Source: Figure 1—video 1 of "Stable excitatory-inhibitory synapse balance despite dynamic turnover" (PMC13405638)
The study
The authors build fluorescent reporters and tracking software to follow presynaptic, excitatory postsynaptic and inhibitory postsynaptic compartments over many hours in cultured mouse hippocampal neurons.

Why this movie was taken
It is a representative test of the excitatory reporter set in long time-lapse imaging. Primary hippocampal neurons from newborn C57BL/6J mice carry three lentiviral reporters: HaloTag-Syb2 (magenta, presynaptic marker, labelled with the far-red dye JF646), mClover3-Homer1c (green, excitatory postsynaptic marker, printed as mClover3-Homer1) and mTagBFP2 (blue, cell marker). Magenta and green signals that overlap look white. No drug or stimulus is described. The caption says 9 days in vitro; the main text gives days 12-14 for this type of experiment, so the age is slightly uncertain. Single panel, resonant scanning confocal, 1.5 µm z-stack flattened to one image, one stack every 5 min for 15 h at 37 °C. Clock is HH:MM; scale bar 20 µm. The image area is black in the last frame supplied (15:00).

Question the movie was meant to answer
Can the labelled pre- and postsynaptic compartments be followed in live neurons over 15 h, and how do their signals and positions compare over that time?

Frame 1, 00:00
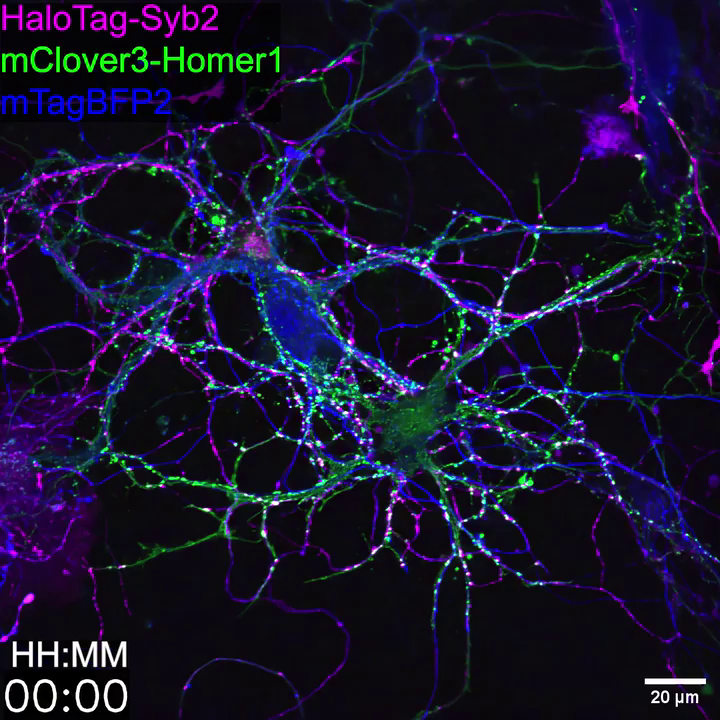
These hippocampal neurons have already built a dense excitatory network, with thin axons running along and across branching dendrites. Syb2 is the vesicle SNARE that drives transmitter release, so HaloTag-Syb2 gathers where axons store synaptic vesicles. Homer1c is a scaffold that links Shank and group I metabotropic glutamate receptors beneath the postsynaptic membrane, so mClover3-Homer1 marks excitatory receiving sites. In other work, both compartments persist for hours to days while their proteins exchange and vesicles move between neighbouring boutons. The experiment asks whether individual sites can be followed through such turnover.

Expression differs between neurons: one cell body is rich in mTagBFP2, its neighbour carries diffuse Homer1c, and another has Syb2 concentrated in its soma, probably in the secretory pathway. Homer1c puncta line the dendrites, especially around the Homer1c-rich neuron, and many coincide with Syb2 puncta, as expected of apposed synaptic partners. Flattening the stack can also superimpose unconnected sites, so overlap alone does not prove a synapse. Homer1c puncta without Syb2 may face unlabelled axons; Syb2 alone may mark inhibitory boutons, vesicles in transit or contacts onto unlabelled dendrites. The neurites are mostly continuous, suggesting a largely healthy starting network, although a few large Homer1c clumps could be aggregates.

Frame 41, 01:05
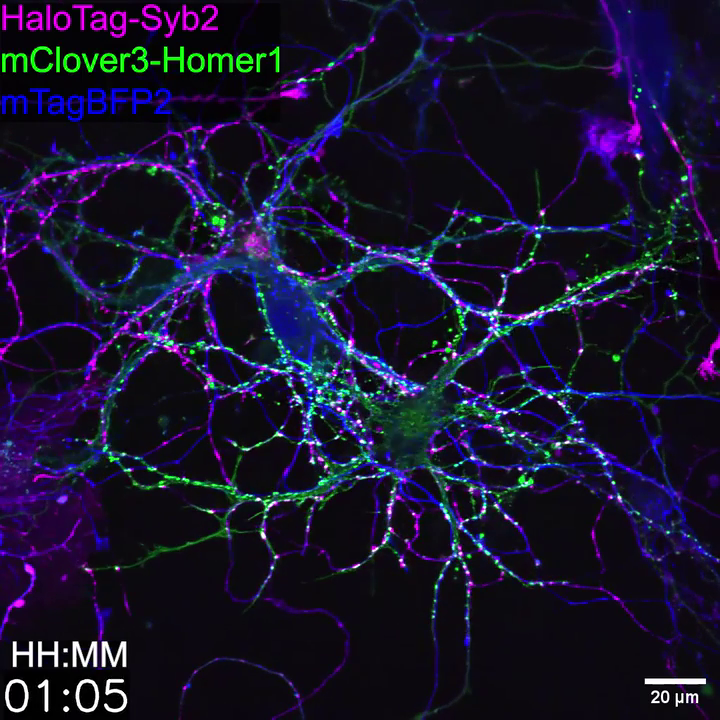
Axons are still growing through a network whose synaptic layout largely holds. A flared, Syb2-rich tip, probably a growth cone, advances about 25 µm above the Syb2-rich soma, moving mostly in the first 45 minutes and then slowing; part of its brightening is only its emergence from behind the label. The fastest advance comes at the upper right: a spiky mTagBFP2-containing expansion sends out a new process that covers about 17 µm in 25 minutes and reaches Homer1c-containing dendrite tips, while a second Syb2-rich tip beside it gains roughly 9 µm. An mTagBFP2-rich swelling, perhaps another growth cone, travels outward along a dendrite bundle. Such advance normally combines actin-driven protrusion with microtubule extension, while motors deliver membrane and Syb2 vesicles before any bouton exists. The earlier list of explanations for Syb2 without Homer1c should therefore include growing axon tips.

By contrast, dendrites around the Homer1c-rich soma keep their branching and most rows of Homer1c puncta, many still coinciding with Syb2. Scaffold molecules probably exchange within these sites without displacing them, though individual puncta cannot all be matched here.

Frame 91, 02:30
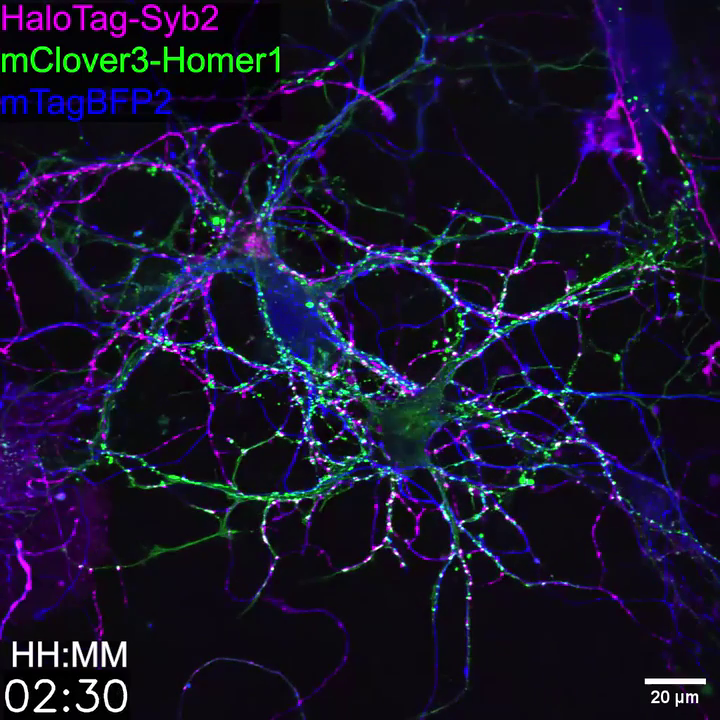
The Syb2-rich growth cone above the Syb2-rich soma keeps pioneering, so its earlier slowing was only a pause. It covers roughly 30 µm in 85 minutes, crosses the dendrite bundle at about 01:45-02:00, then turns down into open space, trailing a Syb2-labelled axon. It passes without halting, which suggests that crossing dendrites did not by itself provide a stop signal; it may also have passed above or below them, since depth is flattened. The mTagBFP2-rich swelling travels outward along that bundle until about 01:45, then nearly stalls near the crossing, probably a separate growth cone following the dendrites as a track.

At the upper right, a second Syb2-rich growth cone comes down behind the first ending, almost on its track, so the pair briefly looks like a fork; the leading ending meanwhile gains about 10 µm. The follower is probably using the earlier axon as a guide. A thick Syb2-rich process at the lower left extends several micrometres, so remodelling is concentrated in axon-like endings. Over the central soma, a large Homer1c clump appears between about 01:45 and 02:00, too large and too isolated to look like an ordinary synaptic punctum. Most Homer1c rows and their Syb2 overlaps around the Homer1c-rich neuron persist, although fine tips of its right-hand dendrite rearrange. Established contacts are probably held by adhesion and scaffolding while nearby axons explore.

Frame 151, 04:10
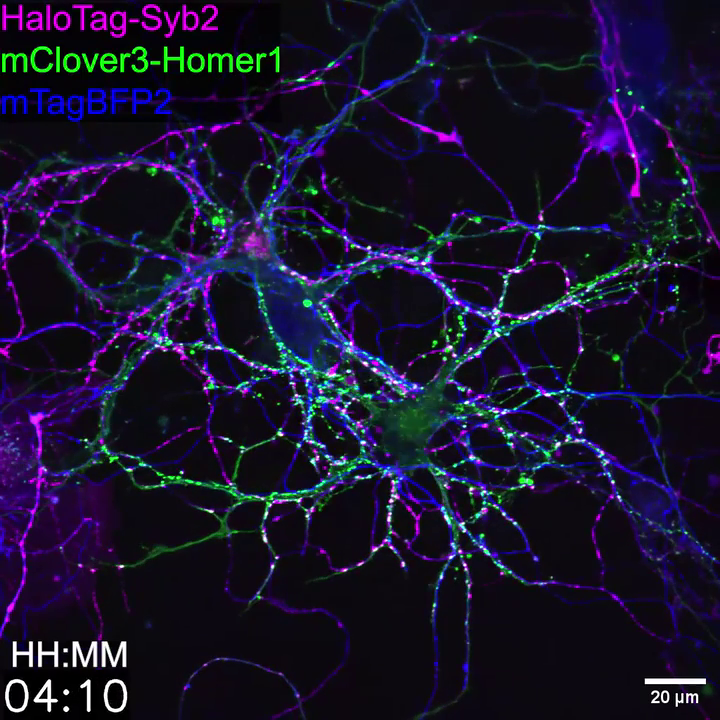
Axon endings are taking turns advancing, while the dendritic synaptic layout stays in place. The fastest is the Syb2-rich process at the lower left, which grows roughly 40 µm in 100 minutes into the neighbouring Syb2-labelled cell area. The pioneering growth cone turns away from its downward course, advances another 20-25 µm and ends beside a thin mTagBFP2-containing neurite. Its trailing axon straightens, suggesting that the tip pulls as it adheres and grows. Whether it touches that neurite, or will follow it, cannot be told from a flattened stack.

At the upper right, the second Syb2-rich growth cone merges with the first axon by about 03:00 and can no longer be told apart, as expected if the two axons bundle together. Their shared front waits, then extends about 10 µm, mostly between 03:20 and 03:50, and ends in a bulb. The spiky mTagBFP2-containing expansion beside it remodels without following.

The single large Homer1c clump over the central soma slowly enlarges, which fits gradual accumulation of material better than a synaptic punctum. Around the Homer1c-rich soma, most puncta rows and Syb2 overlaps persist, so local axon growth does not require wholesale synapse rearrangement.

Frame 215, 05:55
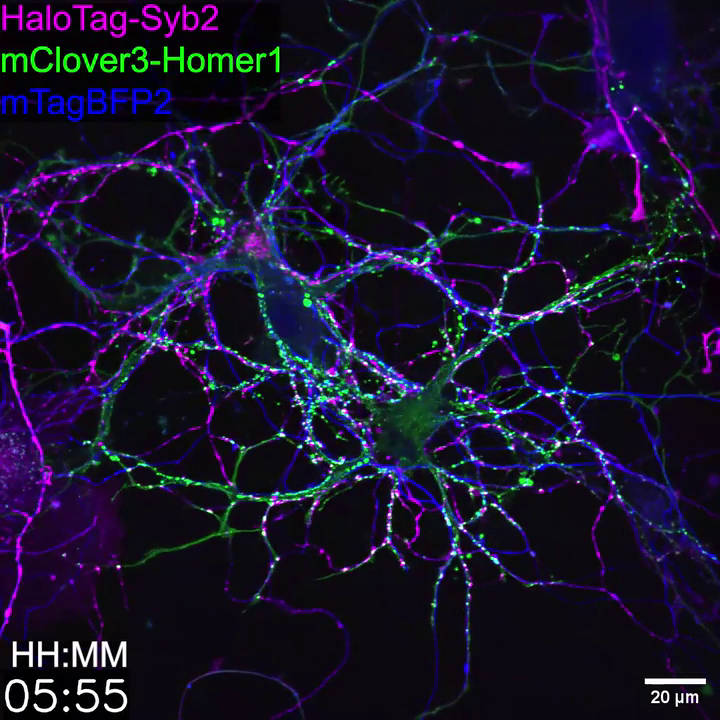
The axon endings are still exploring, now by crossing possible partners as well as growing beside them. The pioneering Syb2-rich growth cone advances about 25 µm, briefly down alongside the thin mTagBFP2-containing neurite and then, after about 05:00, away from it into open space. It therefore does not adopt that neurite as a lasting track. Near the crossing its axon keeps a stationary Syb2-rich swelling, close to where the tip lay at 04:10. This may be vesicle cargo accumulating, or an early varicosity; without clear Homer1c opposite it, it cannot be called an excitatory synapse.

The lower-left axon grows roughly 30 µm past the neighbouring soma to the edge of the field, while the upper-right bulb gains about 8 µm, mostly before 04:45, then nearly stalls. Such separate timing suggests local control of adhesion and cytoskeletal assembly rather than a culture-wide trigger.

The central soma has meanwhile lost about half its mTagBFP2 since the start, although its diffuse Homer1c is steady and mTagBFP2 in an adjoining dendrite bundle has fallen much less. Uniform bleaching alone would not give that pattern; export, slower synthesis or bleaching that replacement offsets unequally are possible. Around the Homer1c-rich soma, most puncta rows and Syb2 overlaps remain recognisable.

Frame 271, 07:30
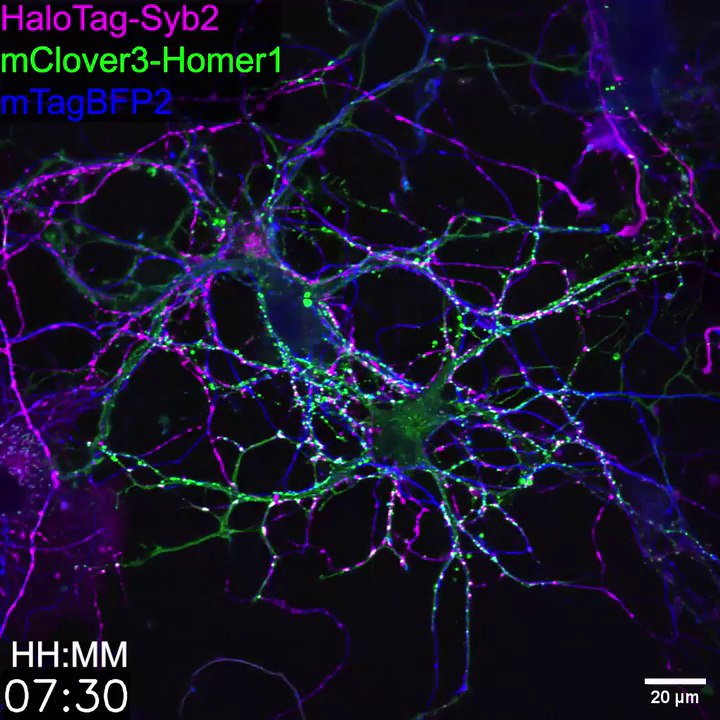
The pioneering Syb2-rich growth cone now meets a possible postsynaptic partner, goes past it, and leaves a Syb2-Homer1c overlap where its axon crosses. It reaches a slender dendrite tip carrying only diffuse Homer1c at about 06:05-06:10, slows slightly, then moves on, covering about 25 µm over the interval. At the crossing a Homer1c punctum becomes detectable by 06:20, is clearly brighter by 06:40 and stays opposite the axon. The timing suggests that contact triggered scaffold clustering; in other neurons, vesicle proteins reach new axon-dendrite contacts within minutes to hours [PMC3103415], and clustering neuroligin gathers the scaffold PSD-95 within an hour [PMC2694798]. Flattened depth leaves contact unproven.

The Syb2 swelling on the trailing axon proves to be mobile cargo: its site empties by about 06:05 as a packet lies some 13 µm farther back, fills again at 06:25-06:50, and is empty at 07:30. Vesicles are probably shuttling both ways on microtubules.

The upper-right Syb2 ending stops growing straight and hooks sideways beside Homer1c-dotted dendrite endings, probably through uneven adhesion or local guidance cues. A separate growth cone containing mTagBFP2 and diffuse Homer1c leaves the upper dendrite bundle at about 06:20, follows an mTagBFP2-containing neurite and then turns off into open space, covering about 25 µm.

Around the Homer1c-rich soma, most puncta rows and Syb2 overlaps still hold, and two large Homer1c clumps now lie over the central soma.

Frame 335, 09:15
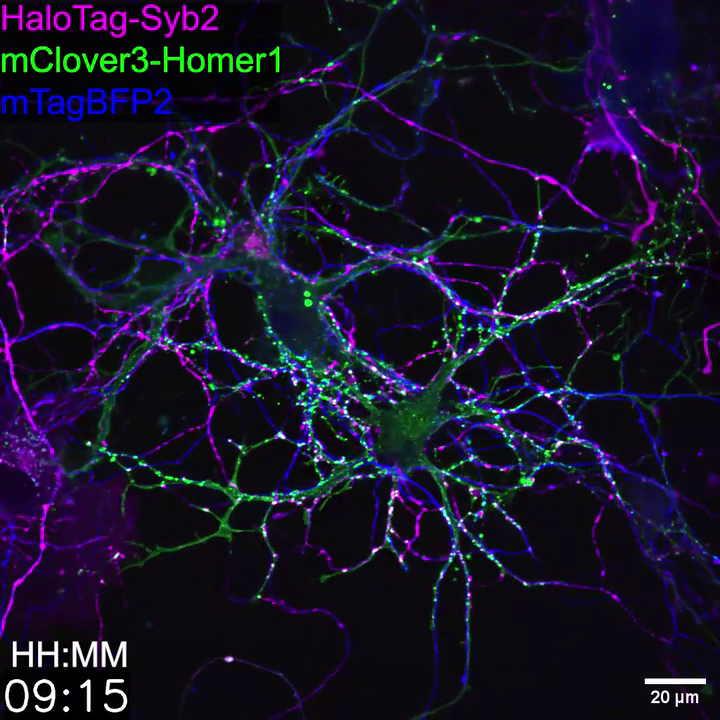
The pioneering Syb2-rich growth cone reaches another axon ending and its advance stops there, in contrast to its passage beyond earlier neurites. It covers the last 15-20 µm by about 08:05 and meets the hooked Syb2-rich ending at the upper right. For the next 70 minutes the two remain close together, while the hooked ending swings back toward a straighter course. Adhesion between the axons, or contact-induced braking of their cytoskeletons, could explain the arrest. The flattened depth leaves touch unproven, and two Syb2-rich endings side by side are not evidence of a synapse.

Behind the tip, the axon stays beside the slender dendrite tip, and the Syb2-Homer1c overlap there persists while Syb2 packets pass through. Passing cargo alone would not keep Homer1c clustered at the same place, so a nascent contact becomes the better reading.

The growth cone containing mTagBFP2 and diffuse Homer1c behaves oppositely: it reaches a Homer1c-dotted neurite at about 07:50-08:05, turns and adopts it as a track, travelling roughly 35-40 µm in all back toward the dendrite bundle. It moves fastest just after turning, about 11 µm in 15 minutes, then slows. A small Syb2-containing bulb left at the turn swings separately. Around the Homer1c-rich soma, most puncta rows persist.

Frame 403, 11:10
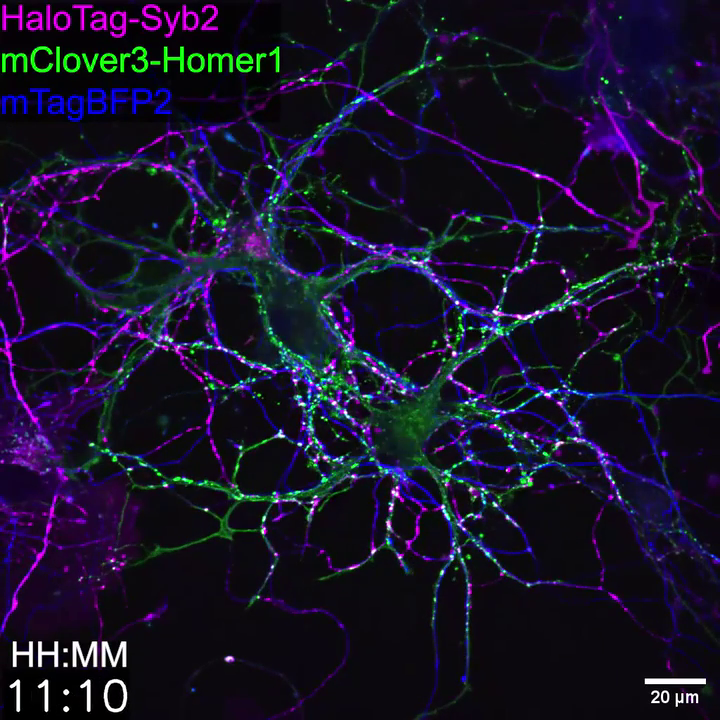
The neurons keep most synaptic rows in place while some concentrated Homer1c is cleared or relocated. The two large clumps over the central soma, which arose during the recording, shrink from about 09:15 and are gone by 10:10, while rows of smaller puncta along that soma and its dendrites persist. A clump present from the start beside the Syb2-rich soma also gets smaller but remains. Such selective loss suggests aggregates or enclosed material rather than ordinary postsynaptic densities. The clumps could have dispersed, been degraded or moved out of the imaged depth; these reporters cannot tell which.

The growth cone that had been following the Homer1c-dotted neurite rejoins the upper dendrite bundle by about 09:40. On that bundle an mTagBFP2-rich swelling then moves outward by roughly 20 µm, probably a growth cone, perhaps the same one. A thinner ending in the open space beyond the bundle shifts about 10 µm, mostly after 10:30. At the lower left, a slender Homer1c-containing branch lengthens by about 10 µm and reaches a cluster of Syb2-Homer1c puncta by about 10:40, so dendritic processes grow as well as axons.

The pioneering axon stays beside the formerly hooked ending, which flares into a fork, so the arrest now exceeds three hours without freezing its neighbour's shape. The Syb2-Homer1c overlap by the slender dendrite tip is still visible, favouring a lasting association, though not proving a synapse.

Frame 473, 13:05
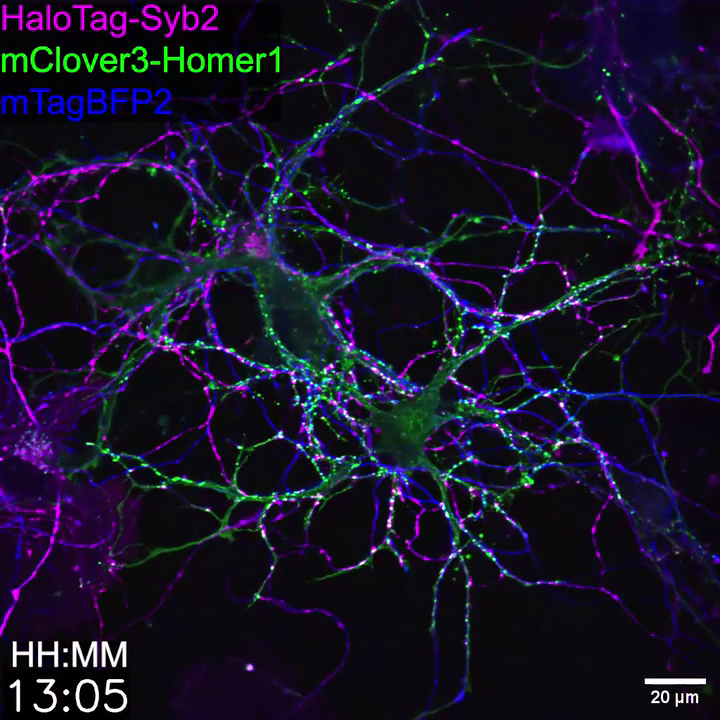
The pioneering axon frees itself after nearly four hours beside the upper-right Syb2-rich ending, so the arrest was a long pause, not a final stop. Its tip broadens by about 11:45, passes across the other ending around 12:05, and then leads a process carrying Syb2 and mTagBFP2 roughly 25-30 µm to the edge of the field. Weakened adhesion or renewed coupling of actin flow to the substrate could explain the release. Behind the tip, Syb2 becomes thinner and more beaded, perhaps as vesicles move forward or gather into packets. The Syb2-Homer1c overlap by the slender dendrite tip outlasts the growth cone's departure, strengthening the case for a stable association.

Two other endings travel about 45 µm. An mTagBFP2-rich one runs along the upper dendrite bundle until about 12:25-12:30, then nearly stalls. A Syb2-rich growth cone crosses open space at the lower left, meets a Homer1c-containing dendrite at about 12:30, turns along it and passes its branch point by 13:05, so it uses this dendrite as a track rather than stopping at first contact.

Below, a dim, flat cell, perhaps a glial cell, spreads into the field; by 13:05 part of a thin curved neurite in its path is no longer visible and a bright particle on that neurite has shifted. Most Homer1c rows around the central neurons persist.

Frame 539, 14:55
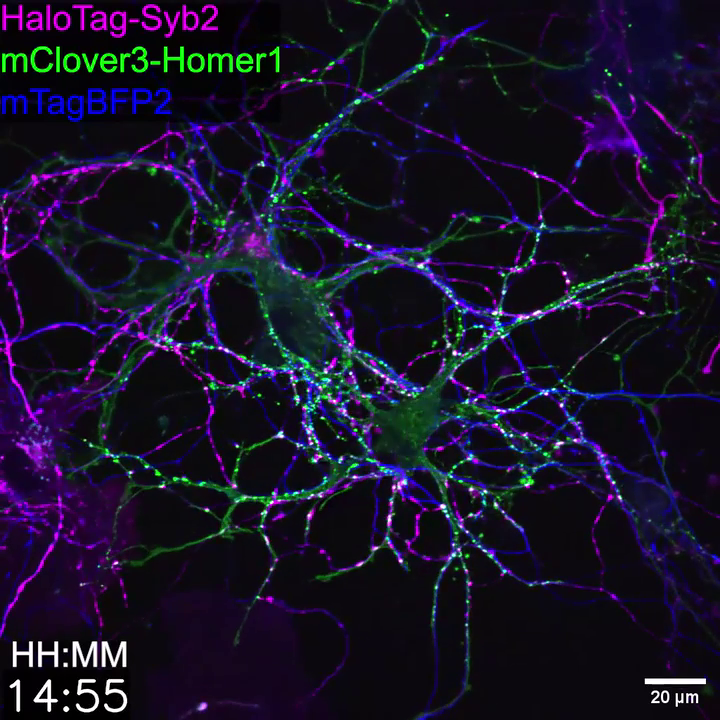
Dendrites keep exploring: near the lower left, a Homer1c-containing dendrite tip grows about 15 µm, mostly after 13:25 and at a fairly steady pace. It carries diffuse Homer1c beyond its last bright Syb2-Homer1c overlap, so this dendrite probably lengthens before synapses populate the new stretch. The dim, flat cell spreads another 20 µm or so into the space ahead, and by 14:55 the tip overlies it in projection, though contact cannot be established. As it spreads, the bright particle moves some 20 µm and the curved neurite is reduced to a displaced fragment. The cell probably pushes or drags them, though the neurite may also be degenerating.

Nearby, the Syb2-labelled shaft left across open space by the growth cone that had followed the dendrite fades piecemeal and is nearly gone. The growth cone itself moves on to the next dendrite by about 13:20-13:35, and Syb2-Homer1c overlap remains where it passed the branch point, so vesicles draining from a thin shaft are at least as likely as retraction. The mTagBFP2-rich ending on the upper bundle remains nearly stalled, extending and withdrawing for a net gain of about 5 µm.

The overlap at the slender dendrite tip remains, as do most Homer1c rows around the central neurons. After nearly 15 hours, a largely stable synaptic layout coexists with mobile endings and cargo, although overlap still does not demonstrate synaptic function.

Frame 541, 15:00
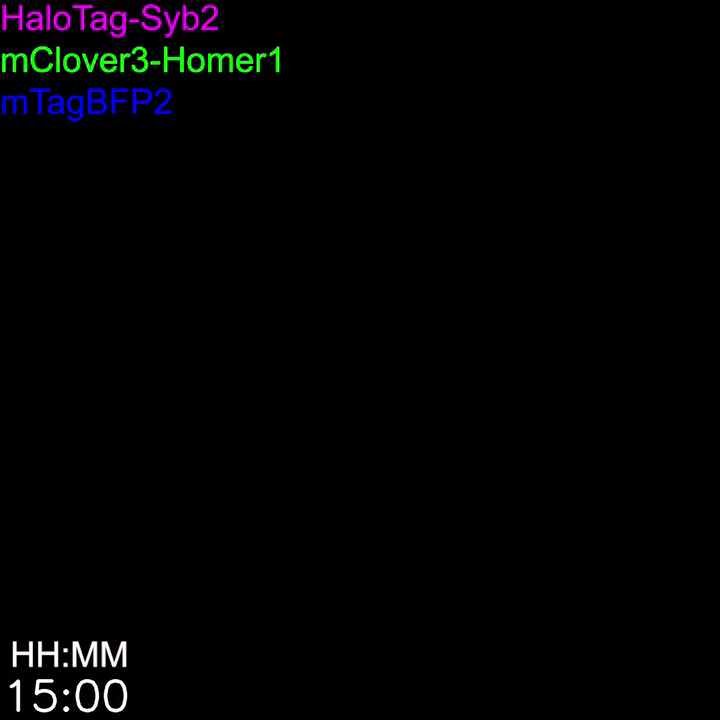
The neurons' state at 15:00 is unknown, because this frame contains no image data, so 14:55 is the last biological observation. The blank should not be read as synapse loss or cell death. Syb2, Homer1c and mTagBFP2 are separate proteins in different compartments and cells, and all three vanish completely within five minutes. Dying neurons would more likely bead, swell and leave uneven fluorescent debris, and none of this was widespread at 14:55. An empty final time point in the recording is the simplest explanation.

The conclusion therefore rests on 14:55: the central neurons still had continuous dendrites, rows of Homer1c puncta and many Syb2 overlaps, while axon endings, one dendrite tip and Syb2 cargo had moved. Compartments can be followed as a largely persistent population for almost 15 hours, although not every punctum could be matched by eye, and neither transmission nor molecular turnover was measured here.

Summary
Hippocampal neurons combine a persistent excitatory layout with restless neurite endings. Syb2 marks vesicle-bearing axons and Homer1c marks postsynaptic scaffolds. Around the Homer1c-rich soma, dendrite branches and most Homer1c rows remained recognisable from 00:00 to 14:55, and about half of the Homer1c puncta in the central network coincided with Syb2 throughout, against about a tenth expected by chance. Adhesion and scaffolding probably hold this layout while individual puncta rearrange; molecular exchange was not measured.

Meanwhile, a Syb2-rich growth cone crossed a dendrite bundle by about 02:00 and passed a slender dendrite tip near 06:10, where a Homer1c punctum appeared opposite its axon. It paused beside another axon ending from about 08:05 to 12:05, then resumed. Syb2 packets moved both ways along its trailing axon. Other growth cones adopted existing neurites as tracks: one carrying mTagBFP2 and Homer1c turned along a Homer1c-dotted neurite after 08:05, and a Syb2-rich one followed a dendrite after 12:30. A dendrite tip lengthened mostly after 13:25. Growth was thus locally timed rather than synchronous. The 15:00 frame contains no image, so it says nothing about cell state.

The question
The movie answers it partly. Compartments can be followed as a population: 00:00, 04:10, 07:30, 13:05 and 14:55 show persistent rows and overlaps in living, still-growing neurons. Single sites are less secure. By 14:55, about 37% of starting positions in the central network still held a punctum within 0.8 µm, for Homer1c and Syb2 alike, against roughly 10% by chance. Even images 5 minutes apart matched only about 75%, so detection errors and small movements add to real turnover. Established Syb2 sites therefore hold position about as well as Homer1c sites; what sets Syb2 apart is its additional moving packets and growth cones.

Identity in dense regions needs the tracks. Signal changes are harder to judge: mTagBFP2 falls about 80% in the central soma but only about a third in an adjoining dendrite bundle, so uniform bleaching is not enough to explain it and one global correction would be unsafe. Flattened overlap does not prove synaptic contact, and inhibitory sites were not labelled.

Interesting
1. Homer1c at the slender dendrite tip changes from diffuse to punctate by 06:20, within about 15 minutes of the growth cone's arrival, and the Syb2-Homer1c overlap persists to 14:55. It may be a synapse caught forming. Confidence is high for the timing and persistence, low for function. Unflattened stacks, Bassoon staining and glutamate imaging at that site would test it.

2. The growth cone passes several neurites but pauses for four hours beside another axon ending. Axon-axon adhesion may act as a reversible brake, or the substrate may differ there. Confidence in the pause is high, in its cause low. Repeated encounters, actin imaging and adhesion-molecule knockdown would separate these.

3. Large Homer1c clumps arise over the central soma during the movie: one at about 01:45-02:00, a second by about 05:00. Both enlarge until about 09:00 and are gone by 10:10, while a clump present from the start beside the Syb2-rich soma shrinks but remains. They could be aggregates, or debris carried by an unlabelled cell. Confidence in the sequence is high, in their nature low. Lysosome and membrane markers, microglial labelling and lower Homer1c expression would help.

